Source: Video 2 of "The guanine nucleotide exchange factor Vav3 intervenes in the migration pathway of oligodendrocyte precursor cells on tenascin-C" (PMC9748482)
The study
The authors culture oligospheres, floating clusters containing oligodendrocyte precursor cells (OPCs), grown from the cortex of embryonic day 13.5-15.5 mice. They plate whole spheres on different extracellular matrix coatings and test what Vav3, an exchange factor that activates Rho-family GTPases, does in OPC migration, by comparing wild-type with Vav3 knockout littermates.

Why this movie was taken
It is an example of the time-lapse migration assay with manual cell tracking. The label in the frames reads "Vav3-/- on TnC; manual tracking": Vav3 knockout oligospheres on tenascin-C (40 µg/ml, over poly-L-ornithine). Single panel, unstained greyscale transmitted-light view; the dark round clusters are the oligospheres. The coloured lines are not fluorescence: each colour is the path of one individual cell, drawn with the ImageJ Manual Tracking plugin. One image every 8 min for 24 h (181 frames). No clock or scale bar is visible in the frames supplied.

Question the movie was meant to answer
How do individual cells from Vav3 knockout oligospheres behave on tenascin-C over 24 h, and what are the speed and shape of their paths?

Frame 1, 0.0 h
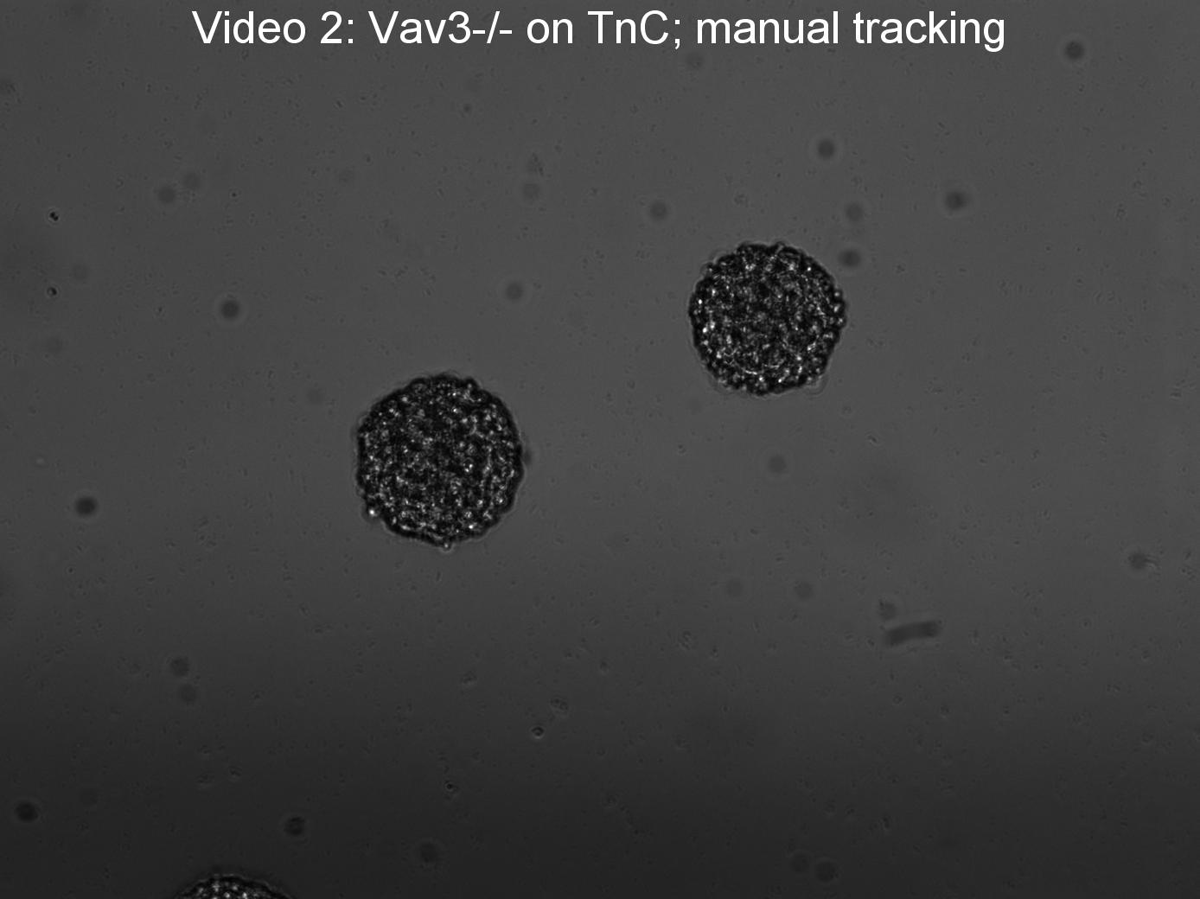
Each oligosphere is a ball of cortical progenitors, OPCs among them, held together by cell-cell adhesion. On a permissive coating, the sphere attaches, peripheral cells extend processes onto the matrix, and individual cells pull free and crawl outward. That crawling depends on Rho-family GTPases: Rac-type activity drives actin protrusion at the leading edge, while RhoA drives the contraction that brings the cell body forward. Vav exchange factors load these GTPases with GTP downstream of growth-factor receptors and integrins. These cells lack Vav3, so the experiment asks whether they can still polarise, leave and keep a direction, perhaps helped by Vav2 or other exchange factors. Tenascin-C makes this a demanding test, since in other work it is a poorly adhesive matrix that tends to restrain OPC migration.

At the start, the cells are still packed together. Two whole spheres, and a third at the field's edge, are compact and nearly circular, with rounded cells studding their surfaces and no migrating cells on the matrix between them. A thin, translucent fringe at the base of the smaller sphere may be the first membrane spreading onto the coating, though one frame cannot establish that. No paths are drawn yet, so speed and directionality remain open.

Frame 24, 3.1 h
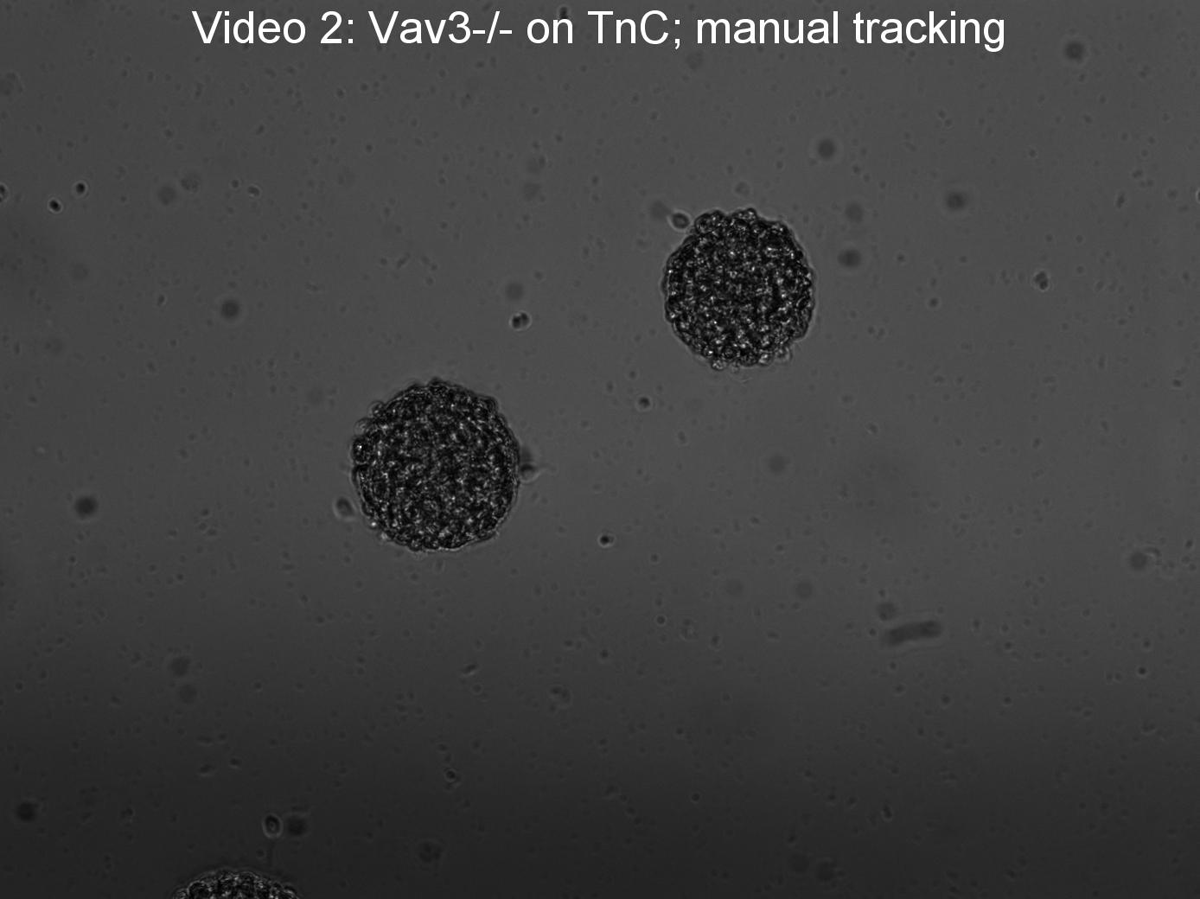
The first cells begin to break away, so loss of Vav3 does not prevent cells from starting to leave on tenascin-C. By 2.5 h an elongated cell lies beside the sphere at the field's edge; by 3.1 h its rounded body sits farther out, apparently still joined to the sphere by a thin process. The larger sphere has also released a cell, which bulges from one flank at 2.5 h and lies separate by 2.8 h, while a second emerges on its opposite flank behind a short outward process. At 3.1 h a cell bulges from the top of the smaller sphere, also with a process pointing outward. This fits actin-driven protrusion while cell-cell contacts still hold the rear, probably with other exchange factors such as Vav2 supplying active Rac.

Most cells remain packed. The spheres stay round without flattening, and the smaller one shifts bodily by about a quarter of its diameter, so its adhesion is probably still weak, although cell traction or fluid flow could have moved it. The earlier basal fringe has not grown into a spreading skirt, which weakens that reading. No paths are drawn yet.

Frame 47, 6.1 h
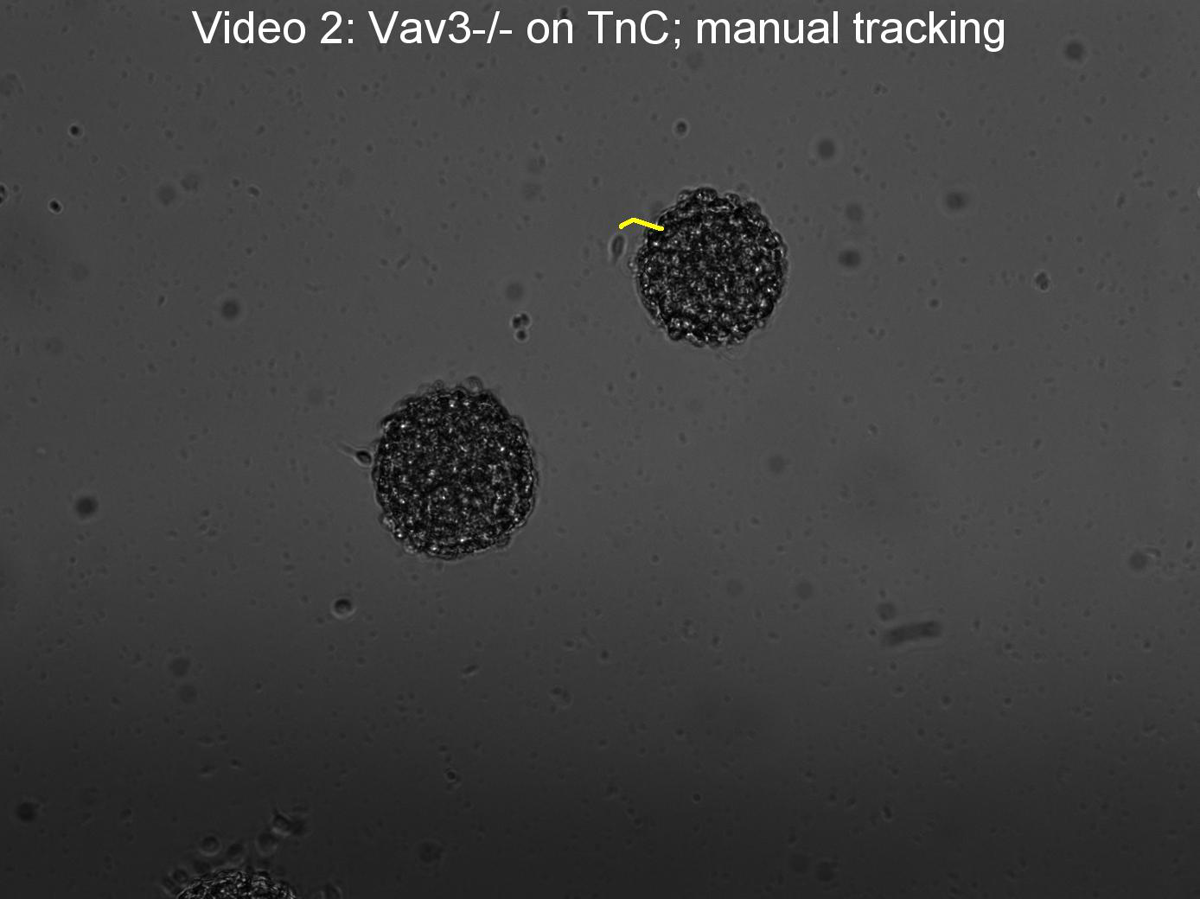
Vav3-deficient cells can leave these spheres one at a time, but several early departures reverse, so detachment is not yet final. The cell emerging from the larger sphere at 3.1 h is clear of it by 3.3-3.6 h, then returns and is lost against the rim by 4.1 h. The cell bulging from the top of the smaller sphere withdraws over the same hour, and one freed from its lower rim by 4.0 h is back in contact by 5.3 h. The first escapee from the edge sphere also drops back close to the rim at 3.3-3.9 h before moving out again. Cell-cell adhesion probably recaptures cells whose grip on tenascin-C is still weak.

Others do get away. The first tracked cell starts at the smaller sphere's edge around 4.5 h, moves out about a third of a sphere diameter by 5.2 h, pauses, then bends; by 6.1 h its elongated body lies alongside the sphere. The first cell off the larger sphere moves steadily away until about 5.6 h, then nearly stalls and looks rounded. Another cell on that sphere extends a long, thin process for about an hour before its body emerges by 6.1 h, so these cells can still polarise.

More cells fringe the edge sphere. The smaller sphere moves another fifth of a diameter; small loose bodies also drift, so flow may contribute to some displacement.

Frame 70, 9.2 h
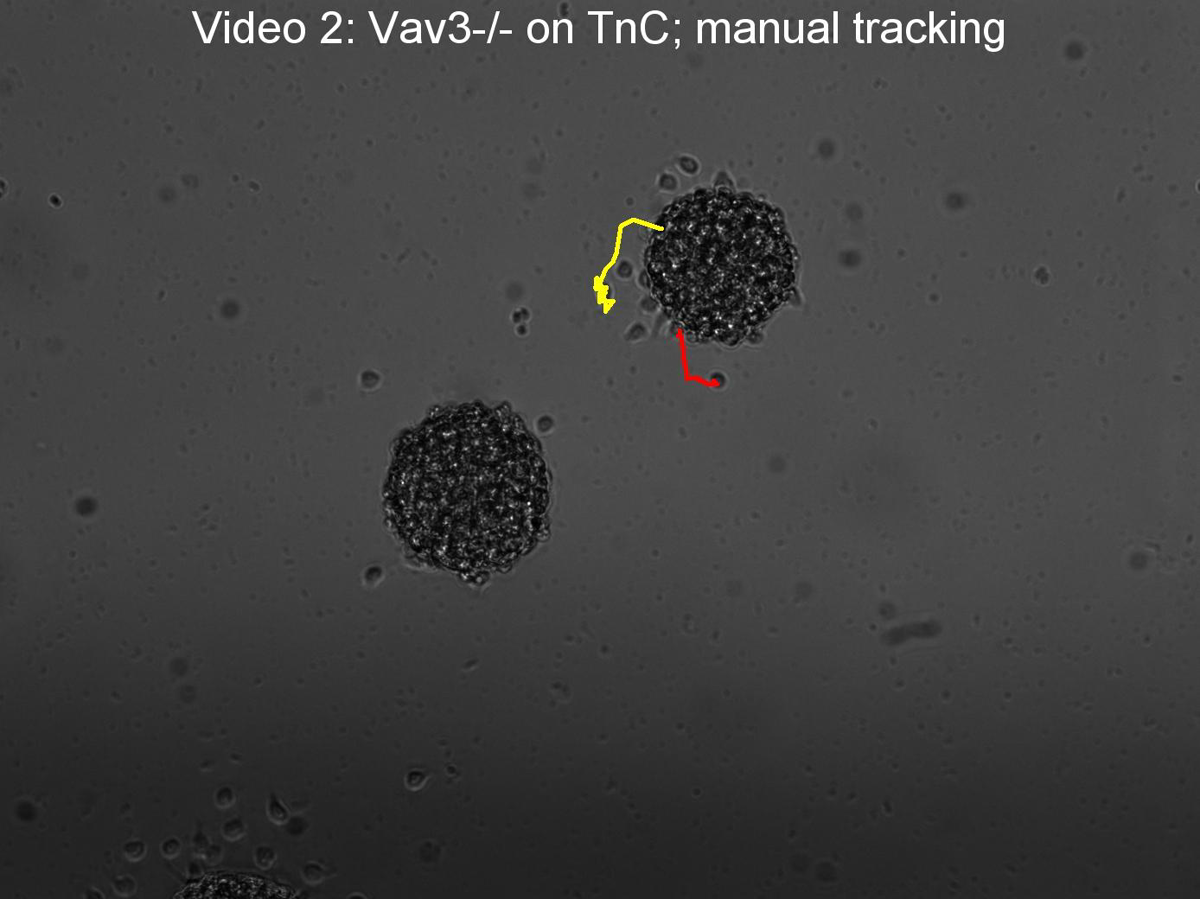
Emigration from the spheres now becomes general, but cells move in bursts and turn often. The first tracked cell moves quickly around the smaller sphere until about 6.7 h, then zigzags in a small area. Its path stops growing near 8.1 h, meaning it stalled or tracking ended. The second tracked cell emerges around 7 h, goes about a third of a sphere diameter straight outward by 8.1 h, then rounds up and turns sideways. The cell that left the larger sphere earlier has doubled back toward it.

Polarity itself seems intact. On the larger sphere a slender process projects for at least 40 min before a cell body follows it out at about 8.3 h, and a cell from the edge sphere, elongated at first, covers nearly a sphere diameter. Probably protrusion works but adhesions to tenascin-C are short-lived, though without wild-type cells the role of Vav3 cannot be separated. Nearby debris stays put, which weakens the flow explanation. The spheres remain round, so cells leave individually rather than spreading as a sheet.

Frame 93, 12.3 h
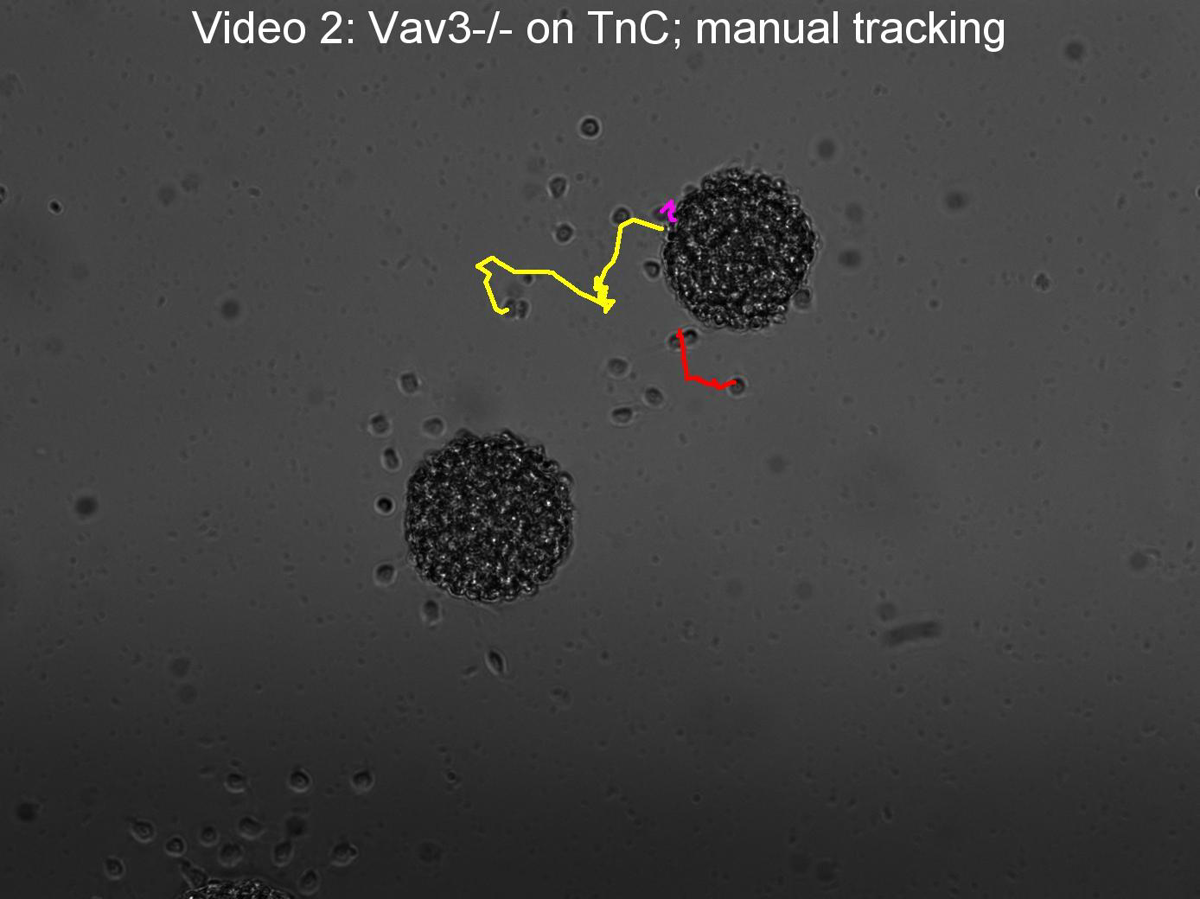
The Vav3-deficient cells keep emigrating, but each alternates between bursts and pauses and loses its direction after a burst. The first tracked cell had only stalled, so its tracking had not ended: after about 9.9 h it moves outward by nearly a sphere diameter until about 11.5 h, then turns sharply and heads partly back by 12.3 h. The second stays rounded and barely advances. A third, tracked by 9.5 h, jitters beside its sphere, so speed differs widely between cells.

The cells also proliferate outside the spheres. One leaves the larger sphere by 10.4 h, rounds up at 10.7 h and is two touching bodies at 10.8 h, so it has divided; one daughter then elongates and crawls off by 12 h. Mitotic rounding therefore explains some rounded pauses. Another cell beside the same sphere shrinks into a dark, still body from 11.9 h and is probably dying.

At 11.2 h an outer cell is joined to the larger sphere by a long process. A second cell comes off at the process base by 11.5 h, and a third, linked in the same way, by 12.1 h. Cells may therefore tow or guide their neighbours out.

Both whole spheres shift about a sixth of a diameter, in different directions and away from their most heavily shed flanks, while debris stays put. Uneven cell traction may explain this; some cells' separation therefore partly reflects the sphere moving off.

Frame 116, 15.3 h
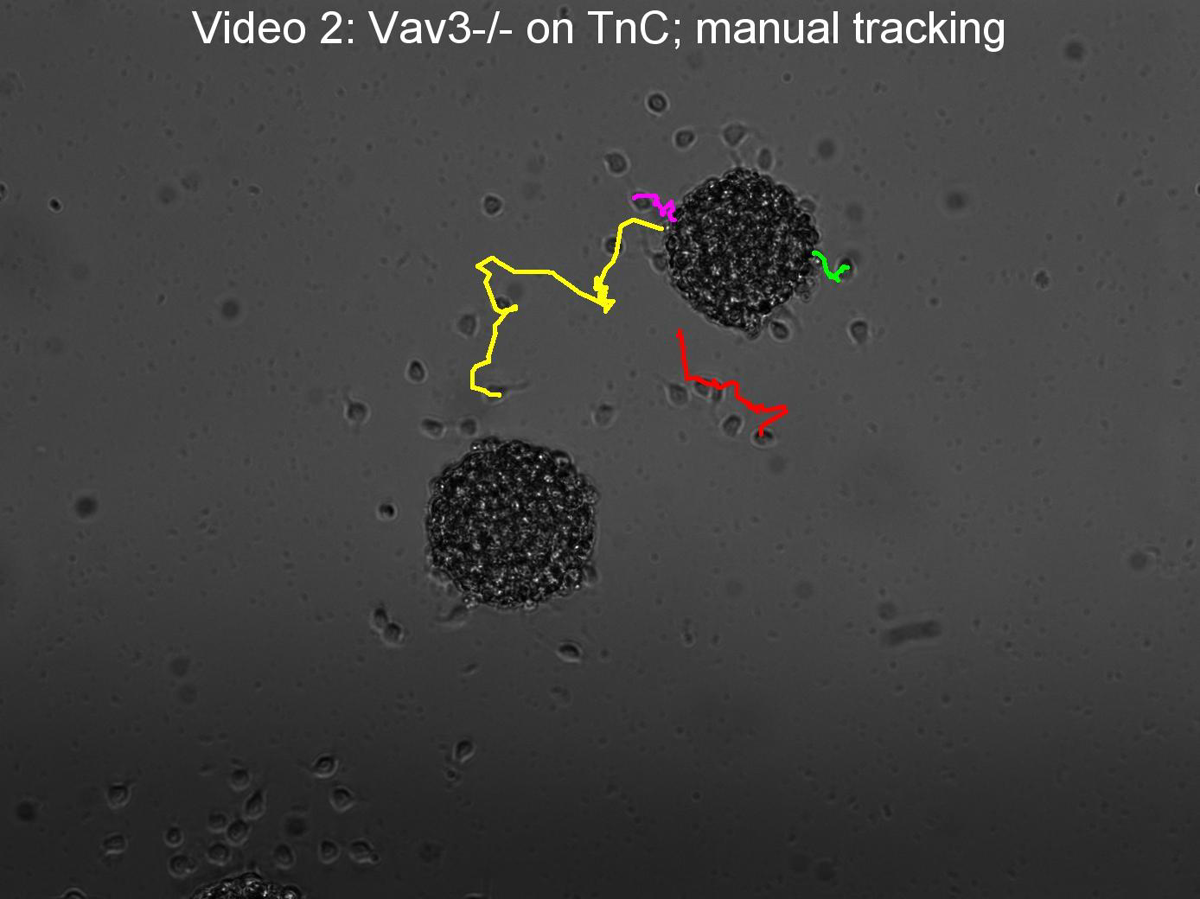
The Vav3-deficient cells now leave from most of the smaller sphere's rim, and a delayed start does not mean a cell cannot move. The third tracked cell jitters against the sphere for hours, then steps about a sixth of a sphere diameter outward in the half hour after 14.8 h, perhaps once its last cell-cell contacts give way. A fourth, on the opposite flank, emerges by 12.8 h, stretches outward by 13.3 h, then hooks sideways.

The freed cells keep their stop-and-go rhythm. The first barely moves until about 13.3 h, runs roughly half a sphere diameter toward the larger sphere by 14.8 h, then turns sideways as an elongated cell with a thin process ahead. Contact repulsion near that sphere is possible, but it turned just as sharply in open space. The second advances slowly outward, then doubles back after 14.8 h. Motility therefore persists while direction does not, probably because the dominant protrusion is repeatedly replaced. The shrunken dark cell beside the larger sphere does not move at all, as expected if it is dying.

The larger sphere creeps farther from its most heavily shed flank, whereas the smaller stays put, perhaps because traction around its rim is now more balanced.

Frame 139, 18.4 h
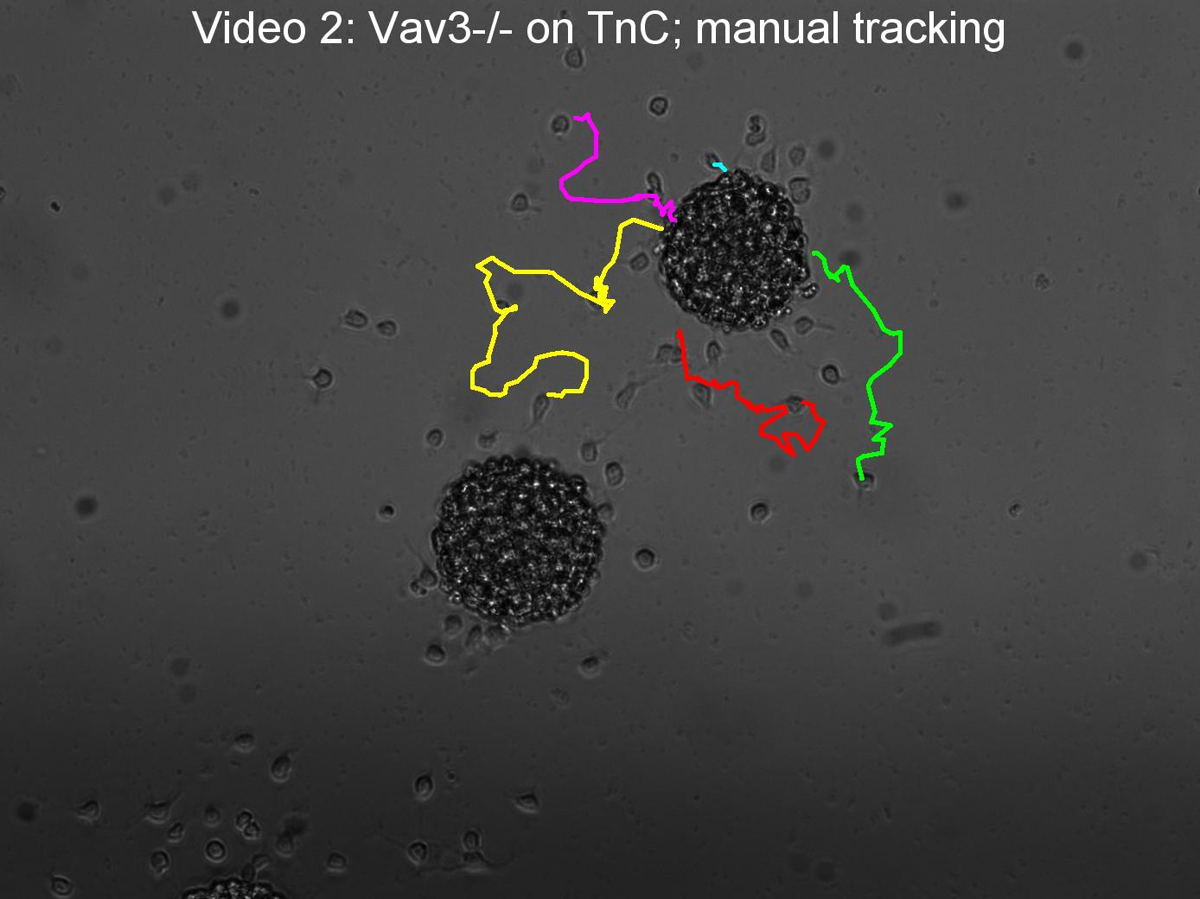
The Vav3-deficient cells can crawl for long distances, but most turn before this carries them far from where they began. The fourth tracked cell is the most persistent: after 15.3 h it runs obliquely away from the smaller sphere, bends near 16.6 h, zigzags around 17.5 h and ends more than a sphere diameter from the rim. The third, once freed, runs straight outward until about 16.8 h, then turns roughly at right angles and slows after 17.9 h, so a late start did not predict poor motility.

The first and second cells loop and end within about a third of a sphere diameter of their 15.3 h positions. The first initially followed the thin process it had ahead at 15.3 h, which suggests that the leading process steers the body. Turning probably occurs when a new protrusion outcompetes the old one, although cell encounters may contribute as the area fills.

The freed population also turns over. Above the smaller sphere a cell darkens and shrinks from about 16.7 h and is breaking into small bodies by 18.4 h, probably by apoptosis. Near the edge sphere another rounds up at 18.3 h and has cleaved in two at 18.4 h. A fifth tracked cell, at the top of the smaller sphere since 17.2 h, has barely moved. Recruitment therefore continues, while the sphere cores remain round.

